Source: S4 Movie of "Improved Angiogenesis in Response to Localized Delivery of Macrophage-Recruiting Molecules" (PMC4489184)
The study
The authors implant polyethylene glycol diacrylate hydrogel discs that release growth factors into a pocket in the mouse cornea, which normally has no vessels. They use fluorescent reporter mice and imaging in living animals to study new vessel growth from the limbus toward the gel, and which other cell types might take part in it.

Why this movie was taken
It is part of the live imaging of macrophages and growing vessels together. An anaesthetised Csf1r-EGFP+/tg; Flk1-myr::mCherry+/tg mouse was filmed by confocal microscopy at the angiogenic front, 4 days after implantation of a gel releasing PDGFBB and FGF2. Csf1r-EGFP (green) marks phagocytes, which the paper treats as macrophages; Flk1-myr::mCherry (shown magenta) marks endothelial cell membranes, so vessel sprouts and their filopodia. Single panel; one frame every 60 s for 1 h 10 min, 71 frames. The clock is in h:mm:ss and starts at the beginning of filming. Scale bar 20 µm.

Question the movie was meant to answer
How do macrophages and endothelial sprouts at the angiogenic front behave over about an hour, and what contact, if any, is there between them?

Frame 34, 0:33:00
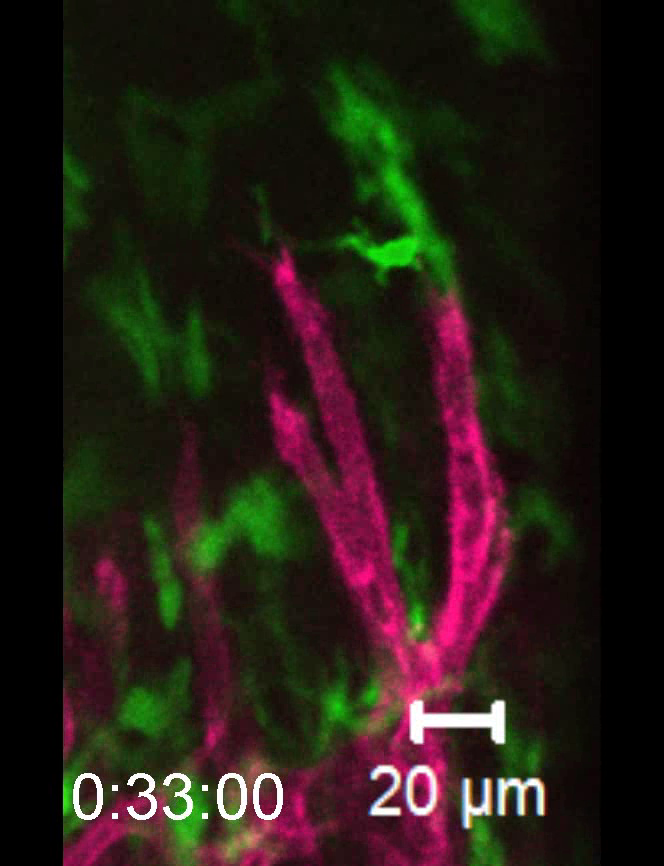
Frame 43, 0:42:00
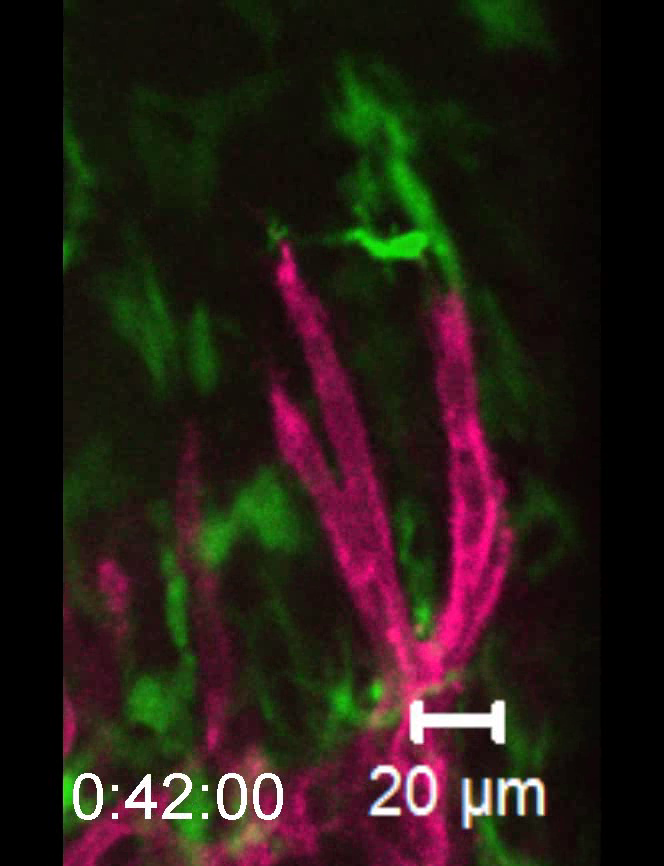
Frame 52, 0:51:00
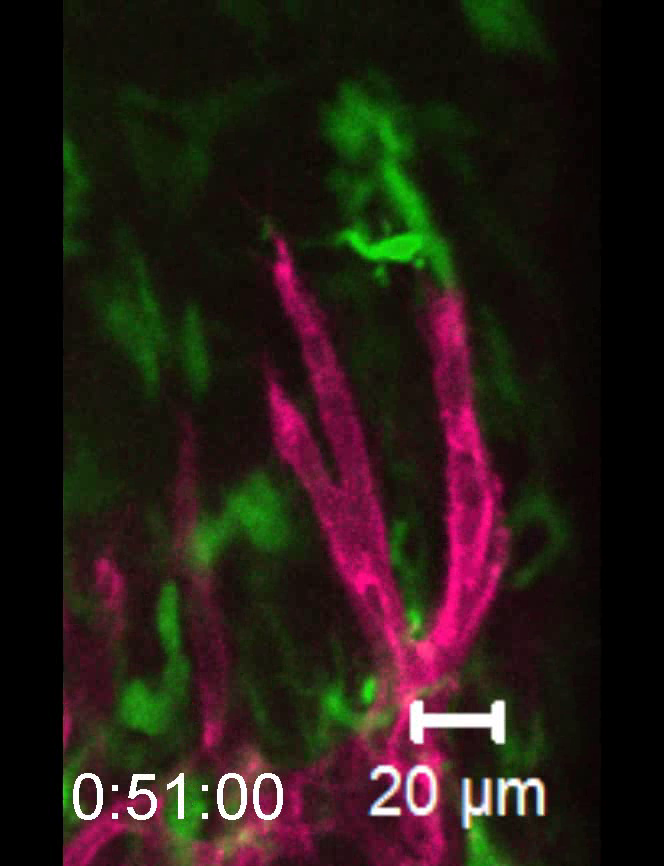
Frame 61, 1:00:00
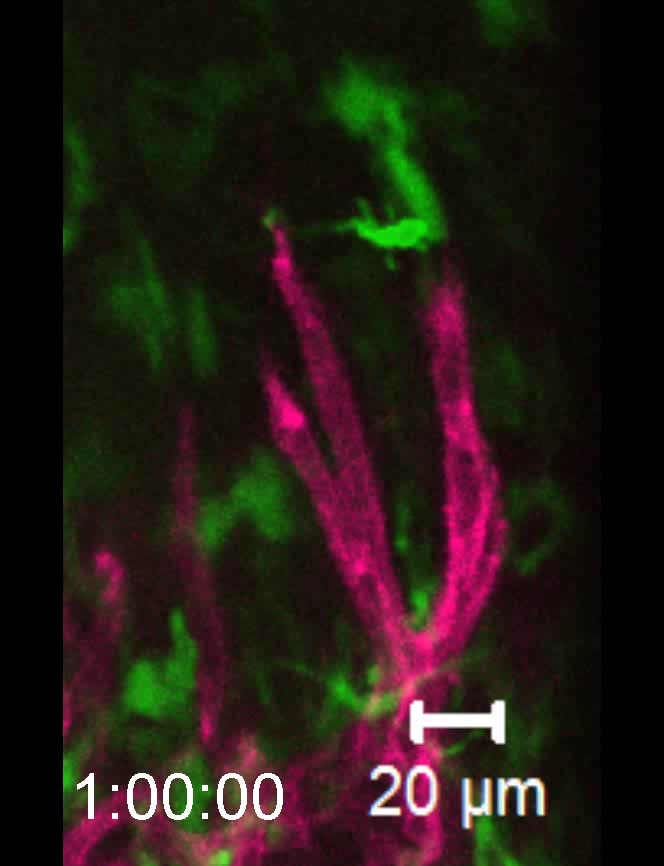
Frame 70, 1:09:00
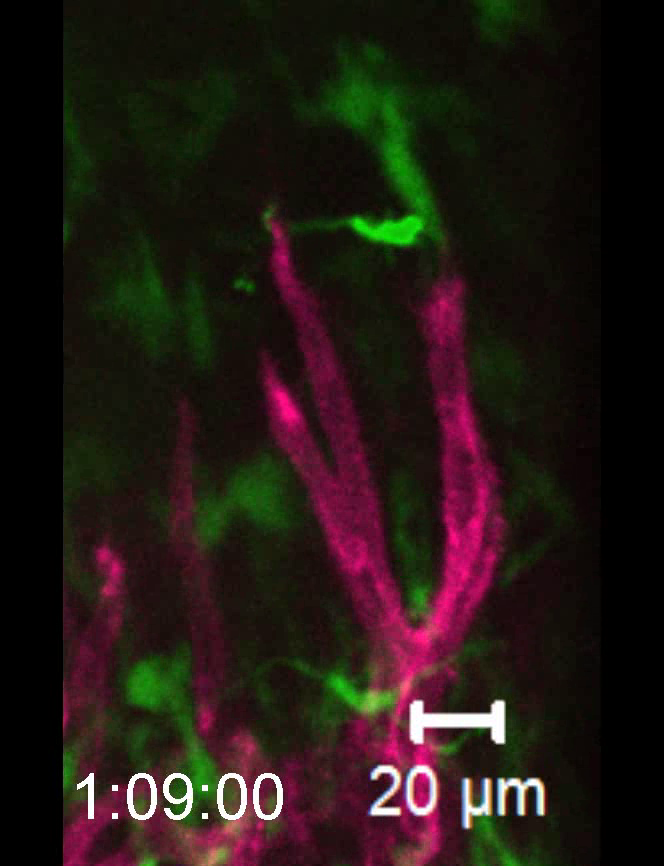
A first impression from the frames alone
One phagocyte process spans the two tips and persists while the same cell's other protrusions turn over. Seen: from about 0:34:00 a straight, thin Csf1r-EGFP process runs from the compact cell to the left tip and can be traced to 1:10:00. Short protrusions on the same cell come and go within minutes. The process stays in place in the tissue, while the left tip grows up to its level and slightly past it, so the contact ends up on the sprout's flank. Established: macrophages bridge neighbouring tip cells during fusion in mouse hindbrain. Inference: here the process may be a fixed tether or lie along a matrix fibre that the sprout grows into, rather than actively seeking the tip. No fusion is seen.

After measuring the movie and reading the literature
Immune cell arm stays at vessel tip
In one living mouse cornea, one macrophage-like cell keeps one thin arm in place for about an hour where a growing vessel tip arrives, but checks gave no sign that the arm holds, slows or steers the vessel.

The tests that the tether or matrix-track idea needs (depth, collagen imaging, cutting the process) cannot be run on this movie, and the tests that could be run came out against a special role. The evidence is one process of one cell in one movie.

Growing vessels in this cornea are led by tips with filopodia, and Csf1r-EGFP phagocytes sit among them. A thin process does run from the compact phagocyte to the left tip. After registration it stands 20-24 grey levels above background, against 1.7 or less on lines right of and above the cell, is found in every frame 34-71, and holds position to under 1 µm. The left sprout advances about 5-7.5 µm to its level or slightly past.

The description needs correcting. The process is faint in the first minutes and continuous in most frames from frame 10. Its far end is not fixed: a hook at the tip extends about 9 µm ahead and then retracts. Between 0:50 and 1:00, green withdraws from the right tip, leaving a projected gap of roughly 7-12 µm, so the bridge does not last at that side. Two green cells overlap there, so the owner is unresolved.

Four measurements weigh against a special tether. The left tip slows when level with the process, but a neighbouring branch that it does not touch slows at the same time. A faint streak beyond the sprout, which would fit a fibre, is no stronger than nearby background boxes. A free-ended process in S5 lasts about as long or longer, some 100 minutes. And the contrast with short protrusions is weak: with local contrast, two of three sites stay occupied for most of the hour, and only one is clearly transient, although shapes at those sites change. In day-11 S6, viewed by eye, one process retracts and re-extends.

Seen, then: a stationary shaft with an exploring end, and a sprout that grows to it. Untested: contact, cause and function. The simplest account is a durable phagocyte process of an ordinary kind.

The S4 legend already says one macrophage bridges these two sprouts; the text details only S5, and Figs 3, 5, 6 and 7 show no S4 frames. Macrophages at tip junctions (PMC3018482) and long-lasting contact with vessel tips (PMC6028026) are known. What is left is timing and geometry in one cell.

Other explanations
1. Process laid along a matrix fibre that the sprout also meets. For: nearly straight and fixed. Against: the end bends sharply at the tip, and the possible continuation beyond the sprout is at null level. Needs collagen imaging; cannot be run here. About 12%.
2. Mechanical tether that holds or steers the tip. Against: an untouched neighbouring branch slows at the same time. Needs laser cutting; cannot be run. About 4%.
3. Process passes above or below the sprout without contact. For: two-dimensional view, depth unknown. Against: the hook stays at the tip. Needs z-stacks; cannot be run. About 12%.
4. Imaging streak or drift. Against: tilted, one-sided, bends at its end, survives registration. About 2%.

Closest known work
Nearest opened: PMC4489184 (source), which reports this macrophage bridging these two sprouts. Left as new: only the timing and geometry (fixed shaft, moving hook, right-side loss), in one cell.
PMC3018482 (opened): microglial protrusions touch tip filopodia and microglia sit where neighbouring tips meet, in fixed retina; no time course in the passages read.
PMC6028026 (opened): live zebrafish wounds; macrophages sit between vessel tips and keep contact until patency. Same durable contact; differs in that cell bodies wrap the vessel and fusion follows.
PMC5493593 (opened): zebrafish macrophages contact regressing vessels.
PMC6045577 (opened): live mouse cornea tip filopodia; says little is known of leukocyte-tip interplay in inflammation.
PMC2938310 (Fantin 2010): could not be opened; known only from citations.
PMC6611798: abstract only.

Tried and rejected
Drift and scan streak rejected as causes. Onset at frame 34 rejected. Slowing as an effect of the process rejected: an untouched branch slows too. Faint continuation beyond the sprout rejected: equal to null boxes. Persistence as a sign of tip contact not supported: S5 free-ended process. Turnover contrast tested with two measures that disagree. Right-front motion is threshold-dependent (349 to 369 at half of shaft level, 384 to 376 at 0.8), so no retraction is claimed. Some right-edge values jumped to the search limit; medians were used. S6 was judged by eye only: one day-11 process retracts and re-extends, others are near or over a thin vessel. Not run: lifetimes of all phagocyte processes; z, collagen and laser-cut tests are impossible on this file.

